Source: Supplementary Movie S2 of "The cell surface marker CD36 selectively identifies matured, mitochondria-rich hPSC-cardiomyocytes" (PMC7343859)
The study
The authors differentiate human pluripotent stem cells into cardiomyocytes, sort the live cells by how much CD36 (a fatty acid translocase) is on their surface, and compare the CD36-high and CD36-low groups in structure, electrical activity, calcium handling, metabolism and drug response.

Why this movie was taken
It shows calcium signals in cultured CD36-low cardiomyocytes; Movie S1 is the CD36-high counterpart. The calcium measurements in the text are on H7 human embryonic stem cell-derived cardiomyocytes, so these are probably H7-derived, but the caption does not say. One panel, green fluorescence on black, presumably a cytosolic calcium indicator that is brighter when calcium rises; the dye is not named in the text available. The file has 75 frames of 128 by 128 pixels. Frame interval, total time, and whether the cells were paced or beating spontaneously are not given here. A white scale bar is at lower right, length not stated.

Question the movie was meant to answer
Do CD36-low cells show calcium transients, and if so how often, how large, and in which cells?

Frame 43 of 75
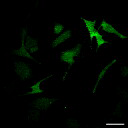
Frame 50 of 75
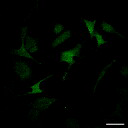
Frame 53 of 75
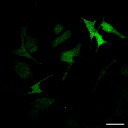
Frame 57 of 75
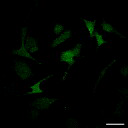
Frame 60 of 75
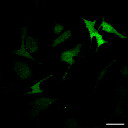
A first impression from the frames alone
An extra beat seems to restart the trio's clock instead of being ignored by it. Seen: the extra onset at frame 46 is followed by an onset at frame 52, six frames later but nine after the regular onset at 43. The next intervals return to seven. The earlier extra onset at frame 30 is also followed by six frames, to frame 36. Known: an impulse that invades a pacemaker can reset its cycle. Inference: the site that sets the trio's rhythm is excitable from within the trio, with little or no pause after the reset. Caution: 28 to 36 is eight frames, which also occurs without an extra beat (66 to 74), so only the event at 46 clearly departs from normal spacing.

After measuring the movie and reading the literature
Extra beats appear to restart the rhythm
In one small group of lab-grown human heart cells, the beat after each of two extra calcium beats came later than the old schedule, clearly in one case and marginally in the other, as expected if the extra beat restarts the rhythm, which is ordinary pacemaker behaviour.

Limits first. The decisive test, timed stimuli across the cycle with voltage recorded, cannot be run on this movie. There are two extra beats, in one co-beating group, and only one stands clear of natural variation by every measure.

Spontaneously beating heart cells carry an internal clock. An unscheduled beat may be ignored by it, or restart it. The first reader proposed a restart in a trio of CD36-low human stem cell-derived cardiomyocytes, from an event at frame 46.

Tracing the three regions and fitting onsets gave extra-free intervals of 6.2-7.4 frames; the spans holding an extra were 8.0 and 9.2, the longest two of ten. On the old schedule the next beats were due near 33.8 and 49.5 but came at 35.1 and 51.65. A skipped beat with kept time predicts 40.6 and 56.4; a restart predicts 35.9 and 52.0, the closest match. For frame 46 this survives every estimate. For frame 30 it does not: a simple edge estimate puts it about two SD out, hardly beyond the longest natural interval. So 2 of 2 point the same way and 1 of 2 is clear. Neighbours decay smoothly and no frames repeat, so editing is unlikely.

What is seen is timing; mechanism is untested. The reader inferred that an impulse from within the trio invaded the pacemaker. Each extra rises between two frames in all three regions, so its origin is hidden. A second discharge of the same cells is at least as likely and would restart the clock automatically. The spindle neighbour is not a consistent trigger: one of its three firings precedes an extra. A shortened return interval fits 1 of 2 events.

No extra beat occurs in the CD36-high movie or in the 12 firings of other cells here, so repetition is not testable. The paper's own CD36-low trace, Fig. S11a, shows doublets labelled irregular beating. By eye one doublet is followed by a longish span and another by an ordinary one, and long intervals occur without doublets, so I claim nothing beyond this trio. I found no post-extra timing analysis in the paper.

Resetting of human stem cell-derived cardiomyocytes has been measured with light pulses (PMC12900431). What remains new is one spontaneous instance. Verdict: the reader's frames and intervals are confirmed; a reset is probable (0.75); invasion from a separate site is unproven (0.2).

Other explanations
(1) Same-source double beat or afterdepolarisation (about 0.5; a mechanism under which timing restarts automatically). For: short coupling in 2 of 2, rise from undecayed calcium, all three regions involved, similar doublets in Fig. S11a. Against: nothing decisive; untested, no voltage.
(2) Beat from one trio cell or a neighbour invading the pacemaker (0.2). For: the spindle cell fires at 43-45, before the second extra. Against: silent near frame 30, and its firings at 10-11 and 67-68 bring no extra, so 1 of 2 extras and 1 of 3 firings match.
(3) No reset, chance variation in interval (0.2). For: event 1 is near the longest natural interval; Fig. S11a intervals vary widely without extras. Against: event 2 exceeds every extra-free interval by every method.
(4) Partial phase delay or re-entrant echo rather than full reset (0.1). Two events at nearly the same phase cannot separate these.
(5) Splice or dropped frames (<0.03). Against: checks.

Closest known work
Nearest: PMC12900431 (opened by passages; 2026), optogenetic phase response curves in human iPSC-cardiomyocyte spheroids. Same: a stimulus resets a spontaneous human stem cell-derived cardiac oscillator, with delay or no effect early and advance after a discontinuity at phase 0.38-0.71. Differs: imposed stimuli and full curves in large spheroids; here two spontaneous extras in one small group of CD36-low cells. What is left as new is only that instance. PMC8178324 (passages opened): interval statistics in hES and mouse clusters; no post-extra analysis in the passages read. PMC8802108 (passages opened): extreme intervals and extra calcium events under aminophylline; not reset. PMC6773847: search result only. Chick-aggregate phase resetting: recalled, not retrieved.

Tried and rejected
Tests needed but not possible: timed stimulation at varied phases, voltage recording, more extra beats, a CD36-high extra beat.
Rejected: splice or duplicates; full compensatory pause; spindle cell as consistent trigger (1 of 3 firings); a different leading cell at frame 46 (fit hinted, but frame 45 shows no rise anywhere, so unresolved). 
Went against the reading: rising-edge z of about 2 for event 1; event 1 next to the longest natural interval; decay edge gives 7.1-7.3 for the second return, so no shortening; Fig. S11a long intervals without extras and a doublet without clear delay.

